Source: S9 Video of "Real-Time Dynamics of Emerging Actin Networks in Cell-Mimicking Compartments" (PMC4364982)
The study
The authors confine purified actin filaments in flow-free, cell-sized microfluidic chambers (0.5 µm high, 5–30 µm wide), joined by a narrow channel to a larger controlling channel. Molecules enter and leave only by diffusion. They add different agents that act on actin, and compare long filaments with filaments shortened by gelsolin, a severing and capping protein.

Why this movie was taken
It is the short-filament case (average length about 1 µm) with filamin, a dimeric protein that binds actin filaments, at a filamin to actin ratio of 0.1. There are no cells. Actin is 3 µM (rabbit muscle), with about one part Atto488-labelled actin to ten unlabelled; brightness reports actin, and filamin is not labelled. Single panel, epifluorescence, greyscale; the round field is presumably one circular chamber. 100 frames, played at 333x real time; no clock is printed, and the frame interval is not given. Scale bar 2 µm.

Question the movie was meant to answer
How does the distribution of short actin filaments in the chamber change, if at all, as filamin diffuses in?

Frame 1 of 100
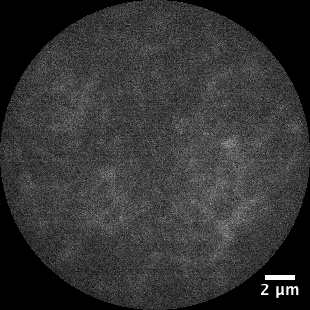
The chamber holds a dilute suspension of short actin filaments, still spread across nearly the whole disc, which is about 20 µm wide and only 0.5 µm deep. Gelsolin severs filaments and stays on as a barbed-end cap, which keeps them near 1 µm. At 3 µM actin, if most is polymerised, that gives roughly two or three filaments under each square micrometre, several hundred in all. Rods this short are stiff for their length, hardly entangle, and should tumble and drift by thermal motion, so without a crosslinker they should stay mixed.

Filamin is a long, flexible dimer with an actin-binding site on each arm. Known from other work, it joins filaments at varied angles into networks, and at higher ratios into bundles. The test is whether filamin arriving by diffusion, with no flow and no motor, can link mobile short rods into larger structures, and where these form.

For now the actin signal is low and diffuse, with no resolved filaments or bundles. Faint patches one to a few micrometres across, one compact spot and one short streak show that the density is already uneven. These may be chance fluctuations or the first filamin-linked clusters; one frame cannot separate them, nor show whether filamin has arrived.

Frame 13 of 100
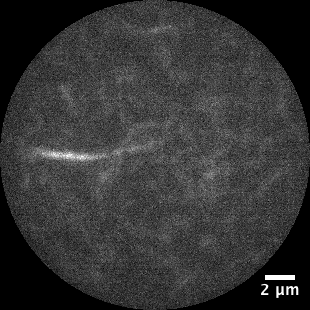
Filamin has very probably reached the chamber and begun joining the short rods side by side. The actin now includes a gently curved bundle with a bright part about 5 µm long, continuing as a dimmer, forked end to nearly 9 µm. Gelsolin-capped filaments of about 1 µm should not make this by growing or annealing. More likely, many rods overlap in a staggered row, each held to its neighbours by filamin, with fewer filaments in the dim tail. In other work, filamin crosslinks filaments loosely until a threshold ratio and bundles them above it (PMC2635933).

The early patches did not persist. From frame 2 faint, curved strands several micrometres long came and went, each lost by the next view, so any links in them were loose. A compact bundle with a bright part about 4 µm long then appeared within one step, at frame 11. It may have condensed from such strands, or drifted in through the channel. It has brightened since, and has swung through a large angle twice, so it is still free to diffuse.

Most actin remains in the diffuse background, so bundling has only started.

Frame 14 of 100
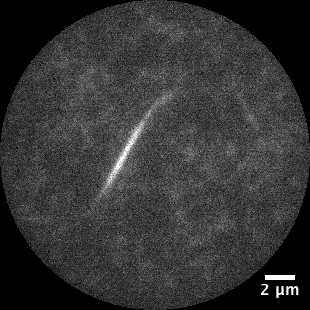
The filamin-linked bundle is still adrift: between these frames it moved nearly 4 µm toward mid-chamber and swung by roughly 60°, if it is the same bundle. Thermal motion could do this to a rod of this length over some tens of seconds, so no flow or motor is needed, and the bundle is evidently not pinned to the wall or tied into a chamber-wide network.

The bundle keeps its bright core of about 5 µm but is now straighter, with dim tapers at both ends, one of them bent. Staggered rods would give this: many crosslinked filaments stiffen the core, while fewer leave the ends pliable. The fork is gone; its branches may have zippered in or come loose, or were only passing strands, so I would no longer treat it as a stable junction.

The bundle also holds more actin. Its summed signal rises by about a third, and it is brighter along more of its length. Filamin has probably added free rods to its sides, though steadier focus could contribute. The diffuse background looks little depleted, so there is plenty left to recruit.

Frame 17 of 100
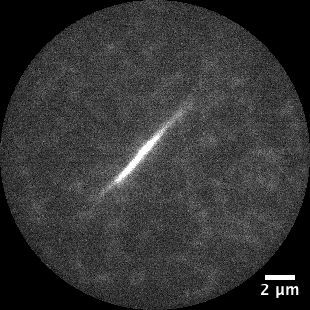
The bundle is now gaining actin mainly by thickening. Its core brightens over successive frames until the middle 4 µm or so saturates, while its overall length stays near 10–11 µm. Probably free rods collide with it, lie alongside and are held by filamin at several points, so they leave slowly. The middle offers the most neighbours to bind, which would explain why it gains most while the ends stay as thin, dim tapers. The core could also be compacting, drawing in rods from its own looser parts. Steadier focus or less motion blur could add some brightness, but the rise persists through changes of position and angle.

The bundle still swings and shifts near mid-chamber, first one way, then back, as expected of thermal motion. Its core also curved and then partly straightened, so it is more flexible than I implied: filamin links evidently let the rods bend or slide together.

The short strand near the wall is no longer recognisable, but diffuse actin remains abundant, leaving plenty to recruit.

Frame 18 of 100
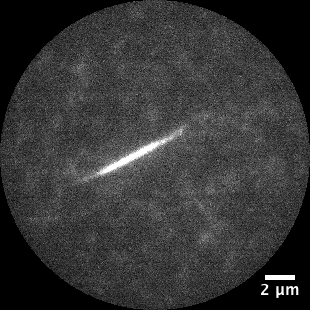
Over this single interval the bundle mostly moves and relaxes rather than clearly growing. It turns by about 20° and shifts by less than 1 µm, modest enough for thermal motion alone, so it is still not anchored. The saturated core stays near 4.5–5 µm, and any added actin there would be hard to see. The core's slight curve has straightened, which fits a springy filamin-linked bundle being bent and released by thermal motion.

The ends change more. The dim taper nearer mid-chamber is shorter and ends in a small bent, slightly splayed tip, leaving the clearly visible bundle about 8.5–9 µm long. Its outermost rods may have been drawn inward, come loose or tilted out of line; one frame cannot decide. A faint strand lies just beyond this tip, but a gap separates them, so I would not call it joining.

Other weak strands remain short-lived, and diffuse actin is not visibly depleted.

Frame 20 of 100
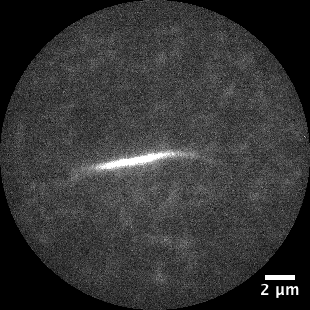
The bundle's thin ends are proving to be its most changeable part, while the thick middle stays intact. The taper toward mid-chamber first gains a loose patch of actin about 1 µm across, nearly meeting a faint strand beyond. It then becomes a dim, curved tail, returning the visible bundle to about 10 µm. This weakens the idea that outermost rods had been permanently lost. They may have been tilted or spread out and then realigned, or filamin may have captured rods from the strand. Since length has fluctuated this much before, I would not count the longer end as net growth.

The bundle as a whole does gain a little: its summed signal rises by about a tenth in the second step, mostly along the middle. That is a lower limit, because the core is saturated.

The core bows slightly and then nearly straightens as the bundle turns a few degrees one way and about 20° back, with its centre moving less than 1 µm. The tapers still curve off at both ends, probably because fewer crosslinked rods make them softer. The remaining actin is not visibly depleted.

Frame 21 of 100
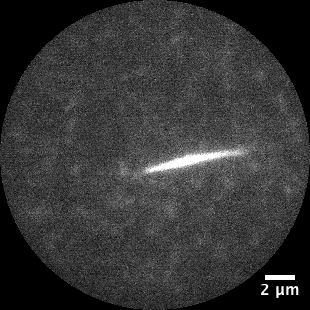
The bundle slides about 3.5 µm almost along its own axis, its middle crossing mid-chamber, while it turns by only a few degrees. A slender rod meets less drag endways than sideways, so thermal motion favours such a slide. The step is larger than most so far, though still plausible over tens of seconds. The bundle is evidently untethered during this step.

The bundle also gains actin and becomes more compact. Its bright part lengthens from about 6 to 6.5–7 µm, and its summed signal rises by at least a sixth, while the whole visible bundle shortens from about 10 to 8.5 µm. The dim, curved tail at the leading end has given way to a straighter, brighter taper. Filamin probably zippered loosely held tail rods against their neighbours, but rearrangement alone would not raise the total, so it has probably captured free rods as well. A small change in focus could add to the rise.

A faint 1 µm patch lies just beyond the trailing taper. It could be shed rods, arriving rods or an unrelated cluster. Diffuse actin is not visibly depleted in one step.

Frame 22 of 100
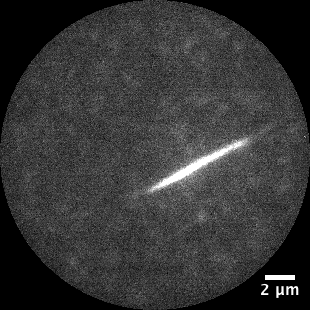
The bundle now lies straighter and reaches farther, with its bright part growing from about 6.8 to 7.4 µm. A thin, dim tail extends about 2 µm from the end nearer the wall, in line with the core, taking the whole visible bundle from about 8.5 to 11 µm. Filamin probably holds a few newly caught rods staggered past the tip, but rods already in the bundle could have slid outward or swung back into line. The summed signal is unchanged within its scatter, which favours rearrangement over growth in this step. So the shortening I called compaction did not last, though the bright part has now lengthened twice running.

The slight bend and thicker middle have given way to a more even width, which fits rods realigning along the bundle. The patch beyond the other end is no longer separate; a faint taper lies there, but joining was not seen. The bundle turns about 15° while its centre moves roughly 0.5 µm, so it can still swing, though so small a shift no longer shows that it is free. Diffuse actin is not visibly depleted.

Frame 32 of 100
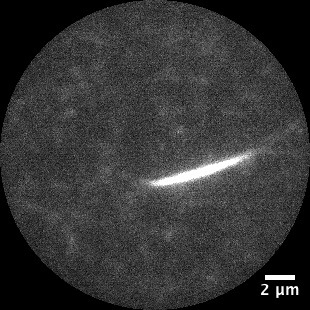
The bundle has stopped wandering. Its steps had averaged over 2 µm per frame, but from the first step of this interval they fall to about 0.2 µm, and ten frames later its centre is still within about 0.5 µm of where it was. The change is abrupt, while the bundle's size barely alters, so thickening and greater drag are a poor explanation. Something has probably caught it: its wall-side tail, which first stretches nearly to the wall in the next frame and ends near a patch of actin that sat on that stretch of wall before any bundle existed, or a chance contact with the floor or roof. It still rocks, turning about 10° at the end.

Growth continues slowly, mainly in girth. The bright part stays near 7 µm while the saturated middle widens and the ends narrow into a clearer spindle, and the summed signal rises by at least a seventh. Filamin is probably holding more rods along the flanks, where a 1 µm rod meets neighbours over its whole length. Saturation exaggerates width and hides part of the gain.

Diffuse actin is slightly dimmer but still plentiful, with faint, shifting strands and no second comparable bundle.

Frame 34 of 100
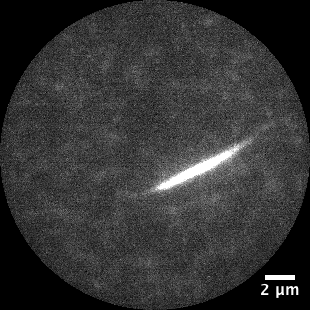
The bundle is still rocking under thermal motion, and the swing brings its core closer to the direction of its tail on the wall side. The core turns about 9°, most of it in the first step, while its centre moves only about 0.2 µm. The tail keeps roughly its earlier slope, so the sharp bend between them largely opens out. That fits a stiff core, with many filamin links, flexing against thinner, softer ends.

The tail's visible part now ends about 2 µm short of the wall, yet the bundle still does not drift. So if the tail holds that end, it does so through rods too few or too spread out to see here; contact with the floor or roof remains the alternative.

The mass of the bundle does not change measurably. Its saturated part is only about 0.4 µm shorter, with a graded taper toward the wall and a faint, curved one at the other end. A few rods may have slid or spread outward at the tips, but slight defocus would do the same. Diffuse actin remains plentiful.

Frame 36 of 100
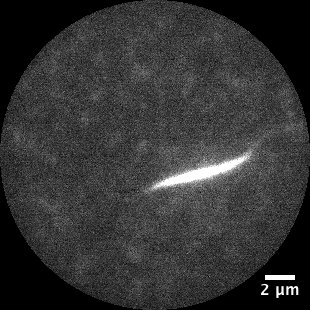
The filamin-linked bundle is flexing along much of its length, not just at its tails. In the first step the core keeps its angle while the wall-side tail swings to a shallower slope. The core then turns about 12° and takes a gentle S shape, both ends staying steeper than the middle, with its centre moving less than 0.5 µm. Thermal bending could do this if filamin lets neighbouring rods slide.

The wall-side tail again reaches toward the wall, now as a faint arc ending in a patch there. A held end would explain both the lack of drift and the bend, but the tail's changing path means any hold is soft, with slack to take up. The wall-side end of the core also moves more than the mid-chamber end, so the tail is unlikely to be the only restraint.

The core's length and summed signal are unchanged within their scatter, so these are changes of shape, not of mass. A faint strand appears beyond the mid-chamber end, then is lost, giving no evidence of capture. Diffuse actin remains plentiful.

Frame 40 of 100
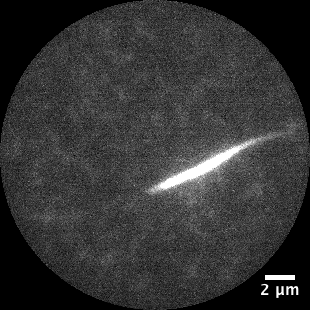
The bundle gains actin again, and its wall-side tail is better filled. The summed signal rises by about a tenth, mainly around frame 38, and stays there, so the bundle as a whole has probably captured more rods. The tail was a faint arc, then a dim straight extension that briefly fell short of the wall, then a broad haze. In the last step it sharpens into a narrow, brighter taper about 4 µm long, continuous with the core. Filamin has probably drawn loosely held rods into line there, perhaps adding new ones or letting core rods slide outward; one well-focused frame cannot say which.

The core turns back by about 10° over the interval and its centre moves only about 0.3 µm, while the tail swings from steeper than the core to shallower. The wall-side end swings by nearly 1 µm while the mid-chamber end hardly moves. The tail keeps returning to the same area of wall, ending in the patch there, which strengthens the case for a loose hold, though contact is unresolved.

A diffuse haze lies along the core's flank, possibly rods not yet aligned, but I do not see them join. Diffuse actin remains plentiful.

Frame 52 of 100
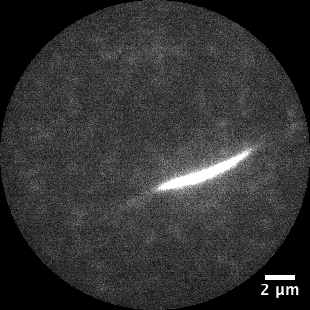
The bundle's core fills only slightly while its wall-side tail comes and goes. The tail dims at first, is well formed and reaches nearly to the wall two frames into the interval, returns as faint arcs and short strands, and ends as a stub under 1 µm long. Such quick turnover suggests filamin keeps many of its rods nearby. The core stays near 7 µm long, and its summed signal rises by only a few per cent, a lower limit because it is saturated.

A faint strand about 2–3 µm long now trails from the mid-chamber end, where weaker ones have recurred, so this end may also be loosely linked to something.

The core turns by several degrees back and forth and finally bows, so its rods can still bend or slide together. Its centre stays within about 0.3 µm throughout. Drag from a bundle filling the 0.5 µm depth would slow wandering but not keep returning it to one place, so a soft restraint is more likely. The mid-chamber end moves less than half as much as the wall end, so floor or roof contact near that end is possible. Diffuse actin remains, though slightly dimmer than at the start.

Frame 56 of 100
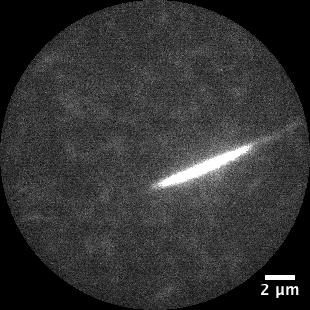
The bundle's wall-side tail is back, now a thin, continuous strand about 3.5 µm long that reaches to within a few tenths of a micrometre of the chamber wall. It begins as a stub, curves steeply as a faint haze, bends over toward the wall, then straightens and sharpens. Such quick recovery suggests that many of its rods never left; filamin probably kept them loosely linked, so they could spread, blur by moving and realign, though new capture is possible.

The strand ends on the same stretch of wall as before, so a hold there is again plausible. Its tip shifts by roughly half a micrometre along the wall, so no fixed anchor is shown.

The core's bow straightens and its angle rocks by a few degrees, again showing springy bending, while its length stays near 7 µm. The strand at the mid-chamber end disappears at once, so stable capture there is unsupported. Diffuse actin does not change noticeably over these few frames.

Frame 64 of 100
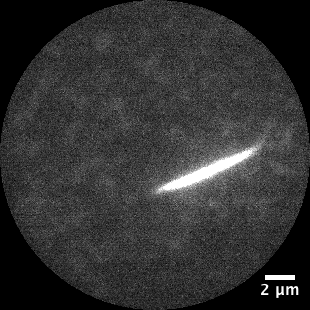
The bundle is now bending both ways while keeping its mass, so its curvature is not built in. It first bows with its wall-side end turned shallower, then curves the opposite way with that end steeper, and straightens again. Filamin's long, flexible arms probably let neighbouring rods shear slightly, so even this thick core yields to thermal bending instead of setting as a rigid rod. Its angle rocks by several degrees and its centre shifts only about 0.4 µm.

The core lengthens by only about 0.2 µm, within its earlier swings, and its summed signal rises by a few per cent, so growth is slow. The wall-side tail spreads into haze, broadly reaches the wall once, re-forms as a curved strand, then ends as an upturned tip about 1 µm long with haze beyond. The bundle stays put even when no continuous strand is visible. Either faint tail rods still hold it, or the core itself touches floor or roof; drag alone would let it wander.

A faint strand recurs at the mid-chamber end over several views, then disappears, suggesting loose, reversible association. Diffuse actin remains, dimmer than at the start.

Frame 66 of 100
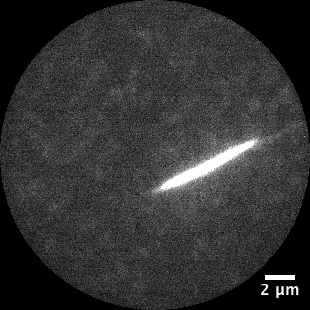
The bundle's wall-side end bends and springs back, and its loosely held rods line up again as a tail. The core first curves, its wall-side part turning steeper and leading into an upswept haze. It then straightens and the haze gives way to a thin, dim strand about 3.5 µm long, slightly shallower than the core and reaching to within a few tenths of a micrometre of the wall. Return within two frames again suggests that filamin kept many tail rods nearby, although an already aligned strand could have drifted into place.

The core stays about 7.3–7.5 µm long, turns only 3–4° overall and shifts its centre by about 0.3 µm, so this is elastic flexing without evident growth. The mid-chamber end returns to the same place while the wall-side end moves about half a micrometre. The tail is dim and changes path, so it is few rods and soft, but it keeps ending on the same stretch of wall. It may keep the bundle from drifting while leaving that end free to swing; contact with floor or roof near the stiller end could do the same. Diffuse actin remains.

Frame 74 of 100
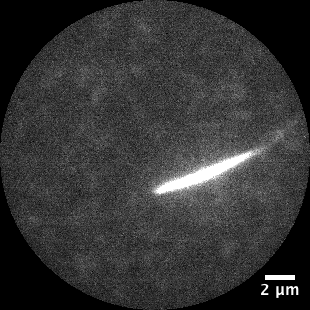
The bundle is hinging where its stiff core meets its soft wall-side tail. The tail begins shallower than the core, brightens and kinks, then turns steeper and fades to haze before re-forming as a thin strand with a small clump about 2 µm past the core. Meanwhile the core turns about 6° shallower, its wall-side end shifting about 0.7 µm while its mid-chamber end returns to almost the same place.

Through these changes the tail's faint outer part keeps pointing to within about 1 µm of the same stretch of wall, so repeated contact there is likely, though attachment is unresolved. The stillness of the other end argues that the tail is a soft leash and not the pivot; the core may also touch floor or roof nearer mid-chamber. The clump could be gathered tail rods or newly caught ones.

The core ends gently bowed, consistent with filamin links yielding to thermal bending. Its length stays near 7–7.5 µm and its middle looks slightly fuller, so slow capture along the flanks probably continues. Haze and faint strands beside the flank pass without visible joining. Diffuse actin remains.

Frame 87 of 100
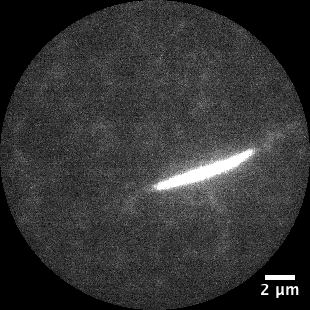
The bundle is quieter and is holding a bend. Its rocking, which had a spread of about 2° over recent intervals, falls to under 1°, and both ends now move by about 0.1 µm or less. Its wall-side third stays steeper than the rest in every view, by about 8° on average, whereas earlier curves soon reversed. Filamin may be re-linking the rods in their bent arrangement, or the tail may be holding that end more firmly. A core filling more of the chamber depth would also rock less, but that would not by itself set a bend.

The core remains about 7.4 µm long, with its centre shifting only about 0.2 µm. It is slightly fuller, and its summed signal rises by several per cent, so rods are probably still being added along the flanks; saturation makes this a lower limit.

The tail gathers into a small clump at the core's tip, fades, returns as a thin strand, then broadens into haze still directed at the same part of the wall, so contact there remains plausible. A faint strand recurs at the mid-chamber end, and another now curves away from the flank; neither shows lasting capture. Diffuse actin persists, without a second comparable bundle.

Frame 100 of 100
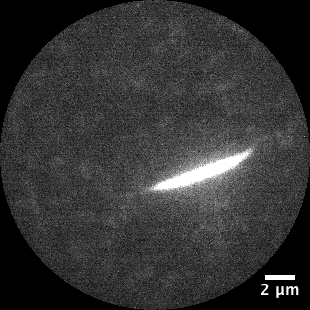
The bundle has settled into a compact spindle that hardly moves. Its rocking stays under 1°, its centre within about 0.2 µm. The bend in its wall-side third persists: it averages about 7° and nearly straightens in only a couple of views before returning. Slow re-linking of rods by filamin in the bent shape, or a steady hold on that end, fits this better than passing thermal bending, though small flexing continues about the bent form. The core stays near 7.3 µm long, fuller in the middle with more pointed ends. A few more rods may be held along its flanks, but saturation hides the amount.

The tail sweeps upward, straightens into a thin strand nearly reaching the wall, then breaks into faint patches, always toward the same stretch of wall. The core stays put throughout. The flank strand vanishes without visible capture.

By the end, filamin has very probably gathered short, mobile rods into one dominant bundle rather than a chamber-wide network. Diffuse actin still surrounds it but is about a tenth dimmer than at the start, while the chamber's total signal has held, as expected if the bundle drew on it. The gain is now slow; whether this is a final balance remains open.

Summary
Gelsolin-capped actin rods about 1 µm long diffuse in a thin chamber, while filamin, a flexible dimer, links rods that meet. No frame interval is given, so times are frame numbers. In frames 1–10 actin is dilute and patchy, with faint strands that last one view. At frame 11 a bundle far longer than the average rod is present, very probably many staggered rods held side by side by filamin. It may have condensed here or drifted in through the channel. Until frame 21 it swings and slides freely, often by micrometres per frame, and more than doubles in signal. From frame 22 it abruptly stops wandering, lying off-centre with a soft, changeable tail pointing to one stretch of wall. It then grows slowly, mostly in girth, into a pointed spindle about 7 µm long. It flexes and rocks by several degrees until about frame 74, then by under 1°, with a slight bend that persists. Diffuse actin remains but is about a tenth dimmer by the end.

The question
The short filaments go from a nearly even suspension (frame 1) to one dominant, compact bundle (from frame 11; clear at frames 20, 34, 64 and 100), with unbundled actin around it. Growth is fast to about frame 22 and slow afterwards. As the bundle brightens, the rest of the chamber dims while the total signal stays level, which fits recruitment from the suspension; bleaching could add to the dimming. They do not form a chamber-wide network, whereas in the paper's long-filament movie with filamin, bundles ring and cross the whole chamber. Filamin as the cause is very probable but inferred: it is unlabelled, its arrival cannot be timed, and this movie has no filamin-free control. The bundled fraction cannot be measured because the core saturates. One chamber cannot show how typical this is: the paper's filamin-cluster disassembly movie starts with a thicker spindle and other clusters in the same chamber, so frame 100 may not be an endpoint.

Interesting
1. The bundle thickens at nearly constant length into a smooth spindle (frames 34–100). In other work, crosslinked actin forms spindle-shaped, tactoid bundles (cited in PMC11322001), and this may be one. Moderately sure of the shape, unsure of fluidity: the core springs back early but keeps a bend late, so links may yield slowly. Test: unsaturated imaging, photobleaching recovery, and whether two spindles merge and round up.

2. Short rods give a discrete bundle, long filaments a network. With fascin, too, short filaments make discrete bundles and long ones connected networks (PMC9479110). That one bundle dominates here suggests starting a bundle is harder than growing one, but this is speculative. Test: many chambers, varied filament lengths and filamin ratios, labelled filamin.

3. The bundle stops within a step or two, at frames 21–23, with little change in size, and then stays near one place. Drag would slow it but not confine it, so it is probably caught: by the tail, which ends at a wall patch that was there before the bundle, or by floor or roof contact. From about frame 32 to 74 the mid-chamber end is the stiller one, so the tail is probably not the only hold. Confident of the stop, not its cause. Test: deeper chambers, different wall coatings, and cutting the tail with a laser.

